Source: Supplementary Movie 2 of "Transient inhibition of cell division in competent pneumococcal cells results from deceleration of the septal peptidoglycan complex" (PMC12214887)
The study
Streptococcus pneumoniae briefly delays division while competent, the state in which it takes up DNA. Earlier work linked the delay to ComM, a membrane protein made only in competence and found at midcell. The authors use live fluorescence imaging and interaction assays to ask how ComM acts.

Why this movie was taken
It is part of the basic description of ComM. Living cells (strain R4601) make mNeonGreen-ComM from its own gene and promoter; brightness reports ComM. Competence was induced with the peptide CSP just before imaging. Cells lie flat, division plane perpendicular to the coverslip, and are imaged by TIRF, which lights only the part near the glass. Left: time sequence. Middle: still average projection of the sequence. Right: still kymograph of the signal at the arrowhead (position across, time downwards), with a small cursor marking the current time. The printed clock runs 0 to 300 s over 61 frames, about 5 s apart (the legend says 3 s). Scale bar 1 µm.

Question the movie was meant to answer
How does the ComM signal behave over time, in position and brightness, in cells lying flat?

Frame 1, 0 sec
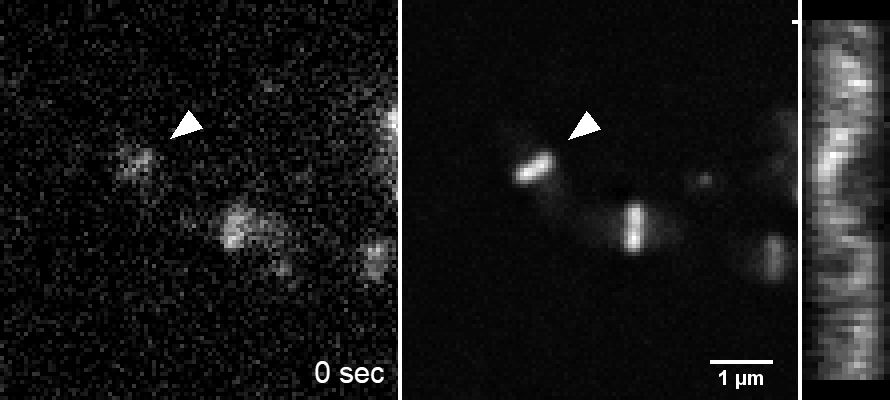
These pneumococci have already made ComM and gathered much of it at their division sites. In pneumococcus, CSP is sensed by the ComD/ComE two-component system, which switches on the early competence genes, comM among them. ComM is a membrane protein that is also known to protect competent cells from their own lysins. At midcell, FtsZ filaments organise the enzymes that build septal and peripheral wall, so ComM is well placed to act on that machinery and hold division back while DNA is taken up.

mNeonGreen-ComM now forms a dim, loose patch in the arrowed cell and a stronger, uneven one in the next cell, with fainter signal beside it that is probably ComM elsewhere in the membrane. Single exposures catch few photons, so this graininess cannot yet be read as clusters. The whole-movie average resolves the patches into narrow bands about 0.7 µm long, roughly a cell width, as expected for the glass-facing arc of a midcell ring seen edge-on.

The movie tests whether ComM sits still in that ring, moves along it as FtsZ and its partners can, or exchanges with the surrounding membrane. The kymograph, which summarises the whole sequence, suggests a lasting band with shifting bright spots inside it.

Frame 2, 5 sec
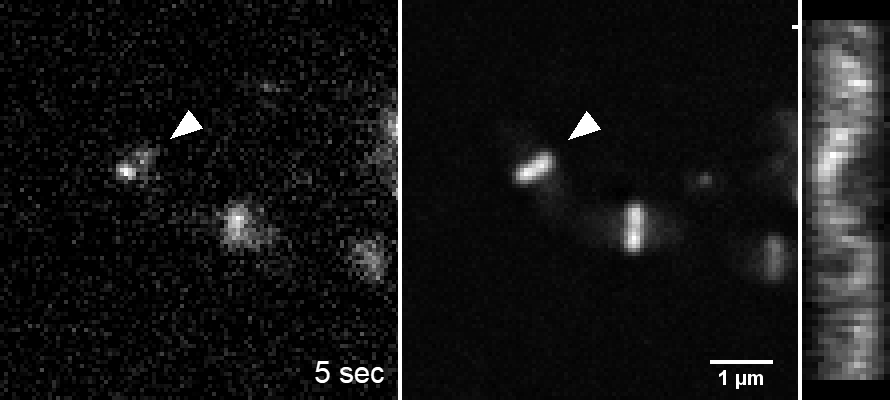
ComM stays at the division sites, but its distribution within them looks different after five seconds. In the arrowed cell, the loose patch has given way to a compact bright spot at the end of the midcell band away from the arrowhead, with dimmer ComM along the rest. Because the spot spans several pixels, it is a better candidate for a real local concentration than the earlier grain. In the next cell, the brightest part now lies roughly 0.3 µm further along the band, toward the end nearer the arrowed cell. Its off-midcell haze thins but persists, although one small patch further out is gone.

ComM molecules probably diffuse in the membrane and are held briefly by division proteins, so local density would rise and fall while the site stays occupied. Travel with treadmilling FtsZ is less easily fitted: its filaments in pneumococcus move about 30 nm/s (PMC6386697), or 0.15 µm in this interval. Two noisy exposures cannot show that the same molecules moved, so direction and speed remain open.

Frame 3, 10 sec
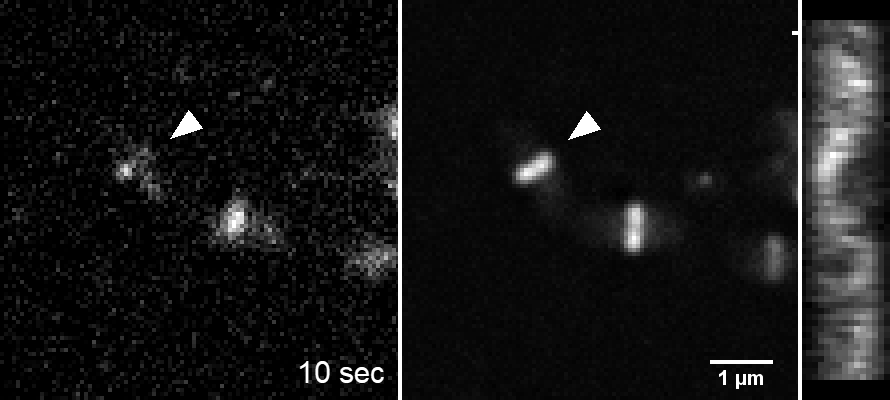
ComM's dense patches now hold their places for five seconds, so some local enrichment outlasts a single exposure. In the arrowed cell, the spot stays at the same end of the midcell band, within about 0.05 µm, although it looks dimmer. In the next cell, the bright patch keeps its position and becomes more compact, lying roughly along the band. A cluster carried at the typical FtsZ treadmilling speed would have shifted about 0.15 µm, so steady transport fits this interval poorly. Local retention, perhaps by a division protein, is more likely, but molecules could be swapping within a spot that appears still.

Some ComM also lies off midcell: faint patches appear beside both bands, where the average shows a weak haze. This is probably mobile or loosely held protein in the surrounding membrane, a possible pool for exchange, though no transfer is seen.

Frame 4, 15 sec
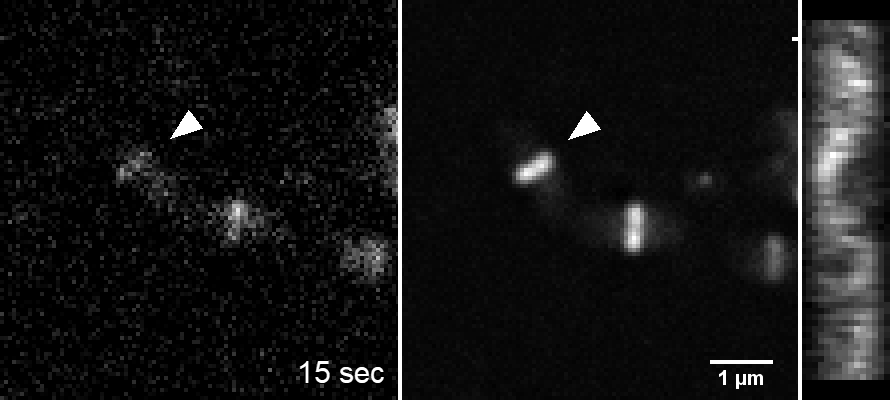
ComM's dense patches loosen while the protein stays at midcell, so at least these local enrichments last only seconds. The arrowed cell no longer has a distinct spot at the end of its band, only a dim, uneven patch across the division site. In the next cell, the compact patch has dimmed and drawn out along the band. Its stronger peak now lies about 0.1 to 0.15 µm closer to the end nearer the arrowed cell, with a weaker one roughly 0.35 µm away.

Brief binding to division proteins, followed by release and diffusion in the membrane, could produce this. The next cell's shift is also within reach of a cluster carried along the ring at division-protein speeds, so transport is not excluded there. Faint signal persists beside both bands, consistent with a mobile pool, but no transfer is seen. Photon noise, a small focus change or bleaching could contribute, because the off-midcell signal and the background have been falling as well.

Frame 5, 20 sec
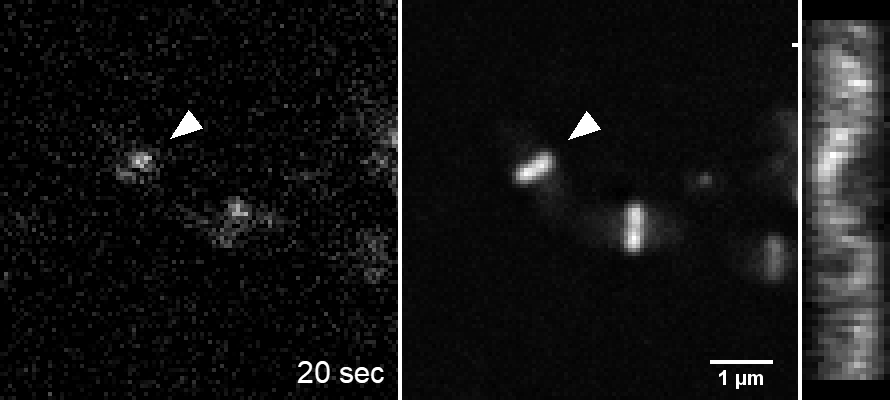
ComM now gathers at the opposite end of the arrowed cell's division site while thinning elsewhere. The new compact spot lies at the end nearer the arrowhead, about 0.3 µm from where ComM was dense at 5 to 10 s. The intervening frame shows only a loose patch, so loss at one end and capture at the other fits at least as well as one cluster crossing the band. In the next cell, ComM dims but its main peak stays within about 0.1 µm of its last position, at the end nearer the arrowed cell. Its centre of density has drifted toward that end since the start, which could be slow movement or selective loss from the other end. The third cell's patch has also thinned.

Fluorescence from the cells as a whole has fallen by nearly half in 20 s, and the haze beside the next cell's band by about two-thirds. Bleaching of the mobile pool under steady illumination probably explains much of that decline, perhaps with some lifting. It cannot explain the arrowed cell's gain, which supports local capture of membrane-diffusing ComM, though no transfer is traced.

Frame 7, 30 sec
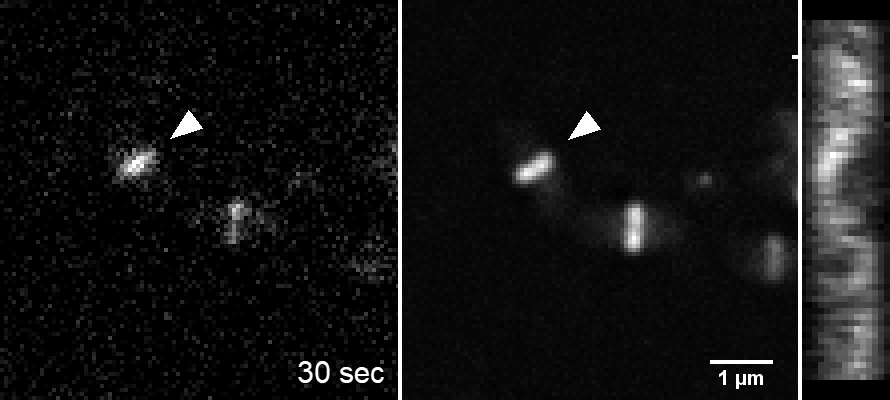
ComM now accumulates along most of the arrowed cell's division site instead of mainly at one end. Its dense spot stays at that end until 25 s and brightens slightly. By 30 s, ComM forms a brighter streak about 0.6 µm long, matching the averaged band, and its peak lies about 0.1 µm further in. The old location remains bright, which suggests spreading or recruitment more than wholesale movement of a cluster. That peak shift is nevertheless compatible with treadmilling speed, so directed motion cannot be dismissed here.

The next cell's main peak stays within about 0.05 µm for ten seconds, while its dimmer ComM becomes better aligned along midcell, so retention still fits that site.

ComM probably reached the arrowed site by capture from nearby membrane or from parts of the ring beyond TIRF's reach. New synthesis is unlikely to add fluorescence this quickly, because mNeonGreen takes minutes to mature. A local change in tilt could also contribute.

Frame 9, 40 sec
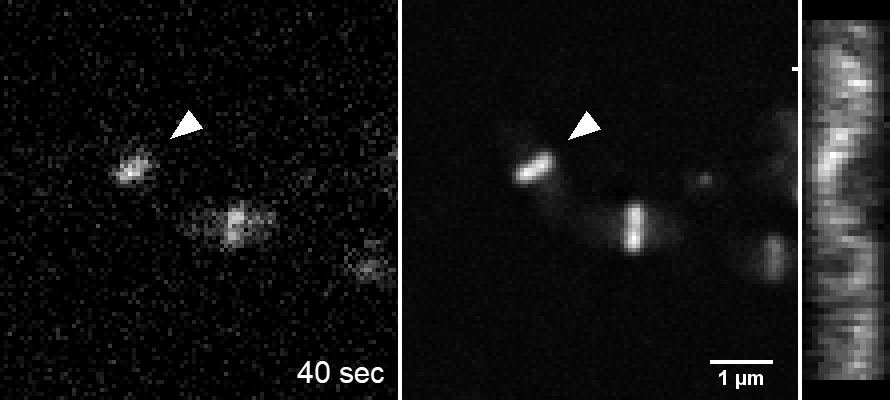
ComM now shows up more clearly in two places in the next cell: a dense band at midcell and a sparse, diffuse pool in the membrane on both sides. Its haze spans about 1.5 µm across the band by 40 s, matching the weak halo in the average, which strengthens the case for a mobile pool. ComM rises in band and haze together, so the pool is not simply emptying into midcell. That cell may have settled closer to the glass, since the third cell also brightens while the arrowed cell dims. Along the next cell's band, ComM gains a second peak about 0.4 µm from the lasting one at 35 s, and both remain at 40 s, so one site can hold separate enrichments.

In the arrowed cell, ComM's peak shifts about 0.15 µm along a nearly stationary band in ten seconds, away from the arrowhead, while dimming. This is roughly half typical FtsZ speed. Slow transport is possible, but uneven loss and recapture would look the same.

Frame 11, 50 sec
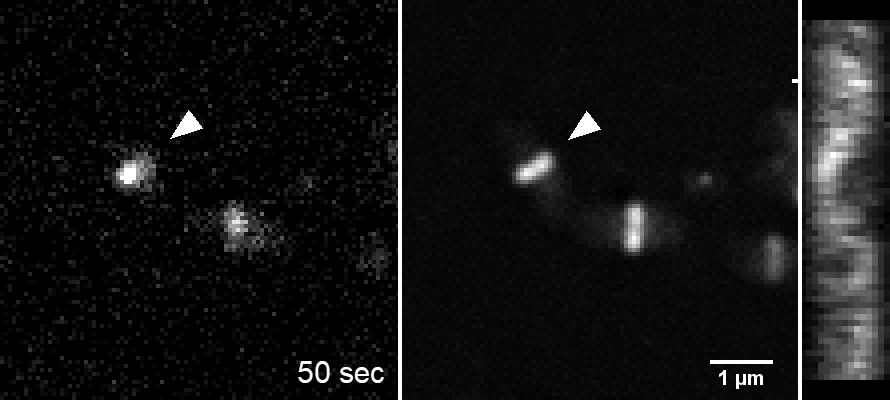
ComM now concentrates sharply at the far end of the arrowed cell's division site, away from the arrowhead, while thinning in the next cell. The peak brightens slightly by 45 s and strongly by 50 s, into a spot about 0.35 µm wide, while the rest of that band stays dimmer. A focus change should have lifted the whole band, so local accumulation is more likely.

This completes a shift of about 0.25 to 0.3 µm from the opposite end since 25 s, roughly 10 to 12 nm/s on average. Most of it came before 40 s; the peak moves only about 0.05 µm in the last ten seconds, whereas typical treadmilling would carry it about 0.3 µm. Slow transport and a handover between two places on the band describe the shift about equally well. ComM coming round the ring from beyond TIRF's reach would also brighten this end with little sideways movement.

In the next cell, two peaks give way to a fuller band at 45 s, then a dimmer central patch. Its haze changes sides, and faint ComM beside the arrowed band is clearest at 45 s. A mobile membrane pool could do this, but so could slight rocking of the cell, and neither change traces a transfer.

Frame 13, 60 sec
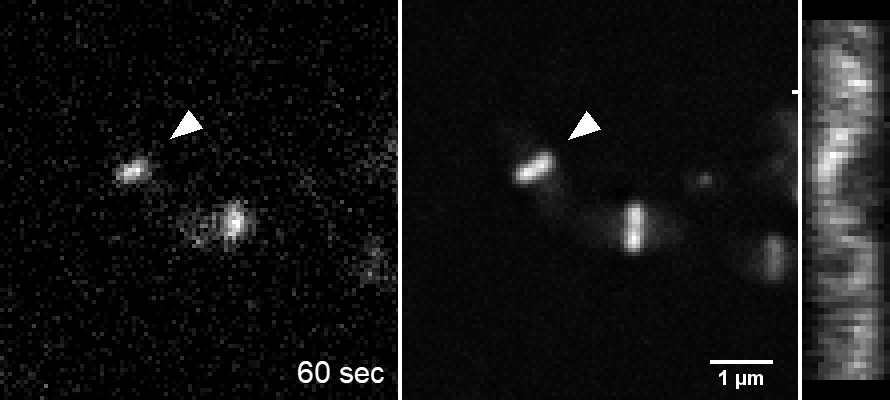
ComM's strong enrichment in the arrowed cell breaks down within ten seconds, while the next division site gains ComM. At 55 s, the spot stays at its end of the arrowed band but dims, and a weaker peak appears about 0.3 µm away, toward the arrowhead. By 60 s, a dimmer, more even streak remains, its peak about 0.1 µm toward the arrowhead from where the spot was. Its drift before 45 s ran the other way, so one cluster carried steadily in one direction fits poorly. Loss from one place and capture at another is more likely.

In the next cell, ComM brightens and lengthens along the band while its peak moves no more than about 0.05 µm, again suggesting retention. Its haze passes from the far side to both sides, then to the side facing the arrowed cell. A sparse, diffusing pool could do this, but so could the cell rocking on the glass.

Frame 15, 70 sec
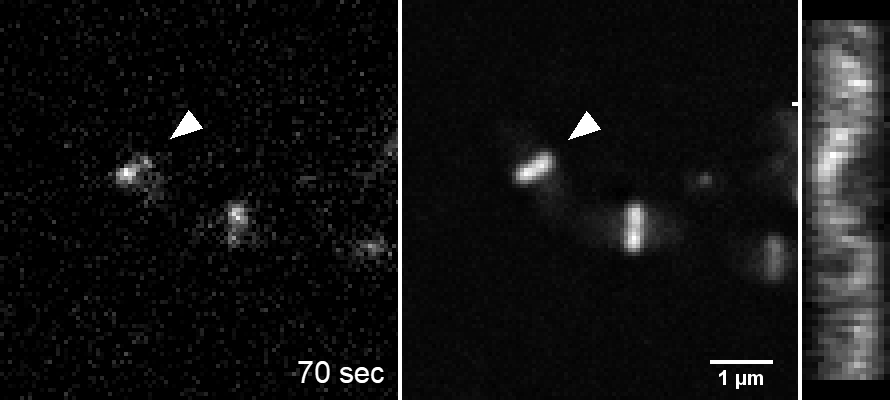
ComM thins along most of the arrowed cell's division site but keeps returning to prominence at the same end, which favours a nearly fixed holding place there. The streak dims by 65 s, leaving its brightest part at the end away from the arrowhead. By 70 s that part has brightened into a compact spot, within about 0.05 µm of its 65 s position, with weaker ComM along the rest. The same end was also dense at 50 and 55 s, so the place outlasts changes in how much ComM it holds, and two places trading ComM fit this stretch better than one moving spot. ComM could also enter from the ring beyond TIRF's reach. Something at that end, perhaps a group of division proteins, may favour binding.

In the next cell, ComM spreads from one central peak into two about 0.4 µm apart, which hold their places from 65 to 70 s while dimming. A similar spacing occurred earlier, so the sites may recur. That cell's haze fades with its band, so a small lift from the glass could contribute. Faint ComM beside the arrowed band appears meanwhile, but no exchange is visible.

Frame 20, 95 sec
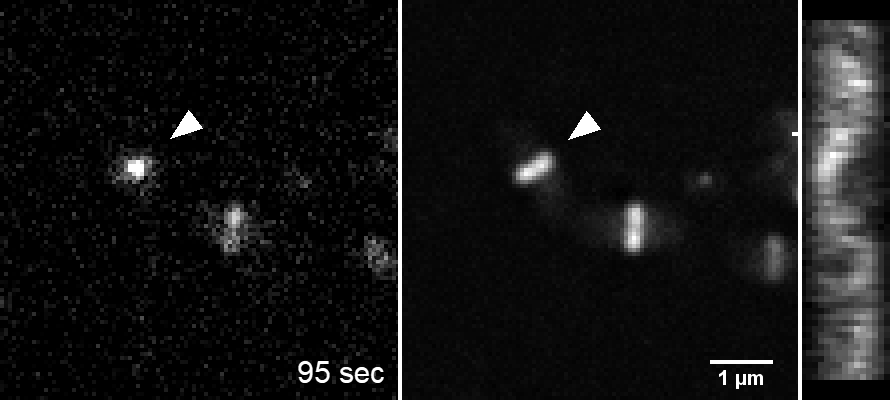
ComM builds up and falls at one end of the next cell's division site without moving along it, the strongest sign so far of capture in place. The peak sharpens by 75 s, stays bright through 85 s and dims by 90 s, and its position holds within about 0.1 µm from 70 to 95 s. Typical treadmilling could carry a cluster 0.75 µm in that time, so something nearly stationary probably binds ComM there. By 95 s the second peak is clear again, about 0.4 µm away, supporting recurring sites. Local enrichments can therefore last for tens of seconds as well as for a few.

In the arrowed cell, ComM first evens out along the band, then forms a bright streak at 90 s that condenses into a central spot by 95 s. No moving peak connects this spot with the one at 70 s.

The two sites change out of step, so a shared focus change fits poorly. The next cell's haze persists as its spot dims, consistent with a mobile pool, but no transfer is seen.

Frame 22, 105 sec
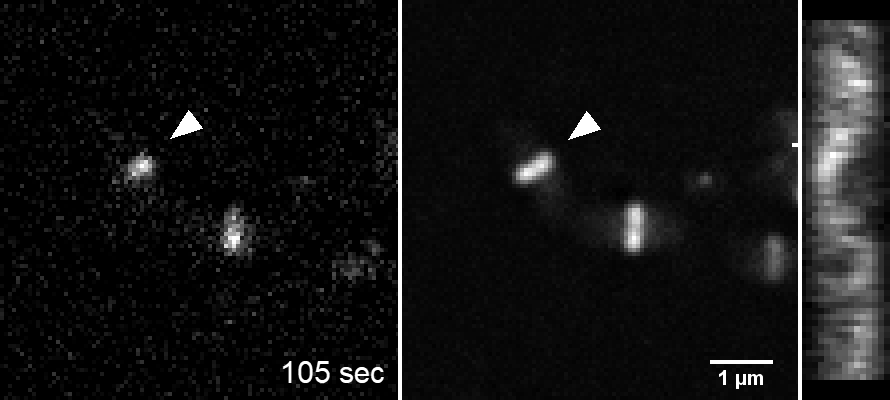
ComM now switches enrichment from one end of the next cell's division site to the other without visibly crossing between. Its upper peak fades while the weaker peak, about 0.35 µm away, becomes the stronger by 100 s and brightens by 105 s, staying within about 0.05 µm. Exchange at nearly fixed binding places explains this better than transport, which would need slightly more than typical FtsZ speed and a travelling peak.

ComM also forms a patch about 0.45 µm beside that band at 100 s, facing the arrowed cell, and is sparser there as midcell brightens. Capture from this pool is possible, but no transfer is traced. The third cell's ComM becomes diffuse and off midcell, showing that occupancy can lapse locally, unless the cell tilted.

In the arrowed cell, ComM's spot dims and shifts about 0.1 µm toward the arrowhead. The kymograph has a slanted trail here, so slow directed movement remains possible at this site.

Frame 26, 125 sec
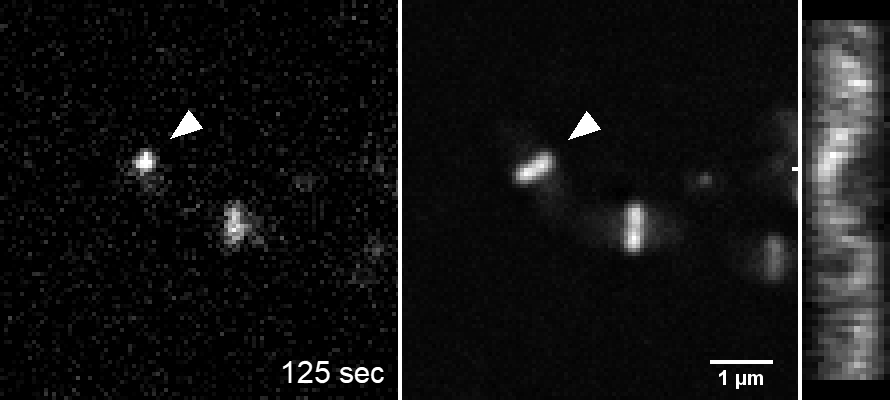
ComM's enrichments now move slowly along the division sites of both main cells. In the arrowed cell, the spot tightens to about 0.3 µm by 115 s, close to the optical limit, and stays strong to 125 s while the rest of the band remains dim. It probably reflects ComM bound to a small group of division proteins. It creeps toward the arrowhead by about 0.1 µm in 20 s, continuing a drift of roughly 0.2 µm since 90 s, or 5 to 6 nm/s. One moving spot describes this stretch better than two fixed places trading ComM.

In the next cell, the low-end peak slides about 0.2 µm toward the other end by 125 s, roughly 10 nm/s, and is seen near the middle of the band on the way. That is not expected if the two recurring places simply exchanged ComM, although uneven loss could mimic part of it.

Both speeds are well below those reported in pneumococcus for FtsZ treadmilling, about 32 nm/s, and below the mean of about 22 nm/s for the septal synthase PBP2x (PMC6386697). ComM may ride a slower complex or pause often. The next cell's haze, mostly on the side facing the arrowed cell at 110 to 115 s, nearly vanishes at 120 s and partly returns on the other side at 125 s, consistent with a mobile pool or slight rocking.

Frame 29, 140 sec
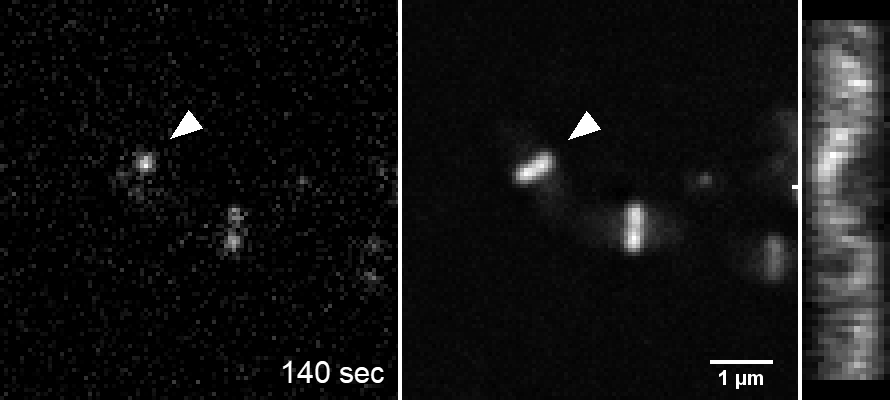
ComM's dense enrichment in the arrowed cell stops creeping and then breaks down in place, while the next cell's enrichment finishes crossing its band. The arrowed spot stays compact and bright to 130 s, then dims sharply by 135 s, its centre shifting no more than about 0.05 µm through 140 s. The slow drift was therefore a temporary phase; if ComM was riding a moving complex, that complex paused before ComM left. Faint ComM reappears at the far end of this band and beside it at 140 s, consistent with release and redistribution, but no molecules can be traced.

In the next cell, the sliding peak reaches the upper end by 130 s and sharpens there by 135 s. It has covered nearly 0.4 µm in 30 s, about 13 nm/s, in a direction opposite to its switch at 100 s. By 140 s the lower peak, about 0.4 µm away, is the stronger, while a weak one remains above. Crossing that gap in 5 s would take nearly three times typical FtsZ speed, so exchange between recurring places fits this step better. One site can apparently show both behaviours. The next cell's haze and band dim at 140 s while the arrowed cell's midcell does not dim further, so a shared focus loss fits poorly, though that cell may have lifted slightly.

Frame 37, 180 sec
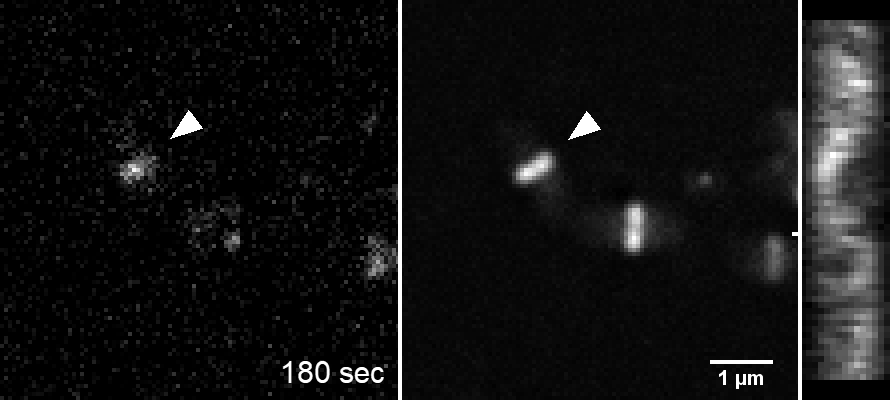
ComM's two binding places in the next cell outlast their own changes in brightness, the best evidence yet for nearly fixed sites there. Its peaks, about 0.4 µm apart, brighten by 145 s, merge into a dim streak at 160 s and reappear by 165 s. The lower one stays within about 0.05 µm of its 140 s position, although treadmilling could carry a cluster more than 1 µm in 40 s. By 180 s ComM is sparse at the upper place and a faint patch lies about 0.5 µm beside the band, consistent with release into the membrane pool, but not traced.

In the arrowed cell, ComM spreads along midcell, forms a bright streak at 165 s, dims again to 175 s and regathers by 180 s near the band's centre, about 0.2 µm from the 140 s spot, with no steadily moving peak linking them.

The third site flares at 145 s and again at 165 and 175 s, when the next cell, and at 175 s the arrowed cell too, is dim. Its earlier lapse was temporary and bleaching cannot explain these swings, though local tilting could.

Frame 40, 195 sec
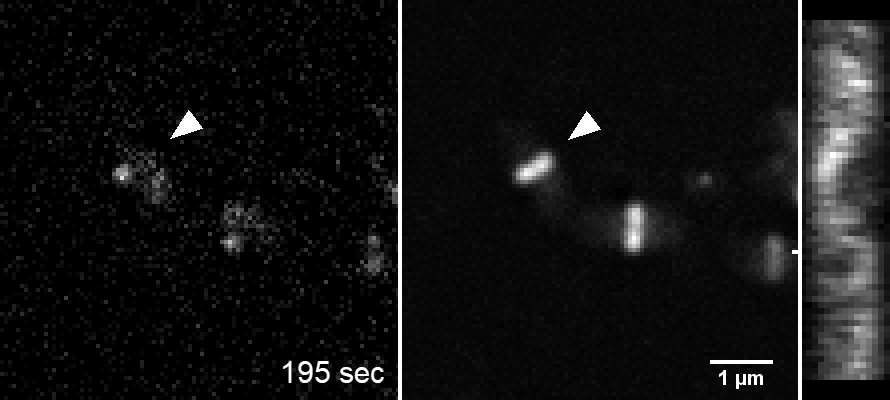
ComM stays bound at one place in the next cell while its surrounding membrane signal empties and refills, so the two populations behave differently. The lower spot holds within about 0.05 µm throughout. By 185 s, the haze and upper signal have almost gone, but by 195 s ComM has regathered at the upper place, about 0.4 µm away, with haze now on the side away from the arrowed cell. A simple lift from the glass should also have dimmed the retained spot, although tilting could explain the haze's change of side.

In the arrowed cell, ComM stretches along midcell at 185 s, then separates into two peaks. The stronger shifts about 0.2 µm away from the arrowhead by 190 s and then stops. This is near treadmilling speed, so brief transport is possible, but uneven release and recapture fit too. As the other peak thins by 195 s, ComM forms a patch about 0.4 µm beside the band, consistent with release into membrane, though no molecules are traced.

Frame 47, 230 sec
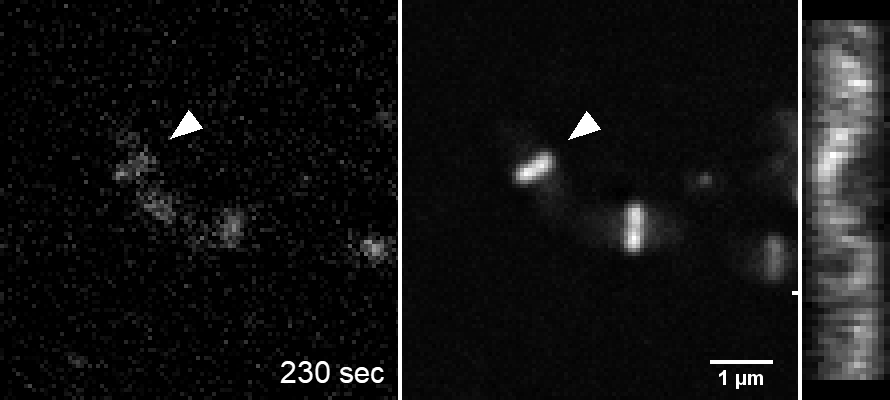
ComM's bound and membrane populations keep changing separately, and by 230 s the arrowed cell shows its off-midcell pool unusually clearly. Its end spot holds within about 0.05 µm from 190 to 210 s, while the patch beside the band disappears by 205 s without brightening the spot. Retention explains that better than steady treadmilling. By 225 s ComM lies more evenly along midcell. At 230 s the midcell peak weakens further while a patch about 0.7 µm away becomes about two-thirds as bright as the band, with faint haze on the opposite side. Release and membrane diffusion could do this in seconds; tilt alone fits poorly with haze on both sides, though inflow from beyond TIRF's reach remains possible.

In the next cell, ComM shares its two places at 205 s, then favours the upper by 210 s, about 0.4 µm from the lower. Exchange again fits better than transport. Both peaks then blur into a dimmer central patch by 225 to 230 s, so the two places are no longer resolved, either because ComM left them or because the image softened.

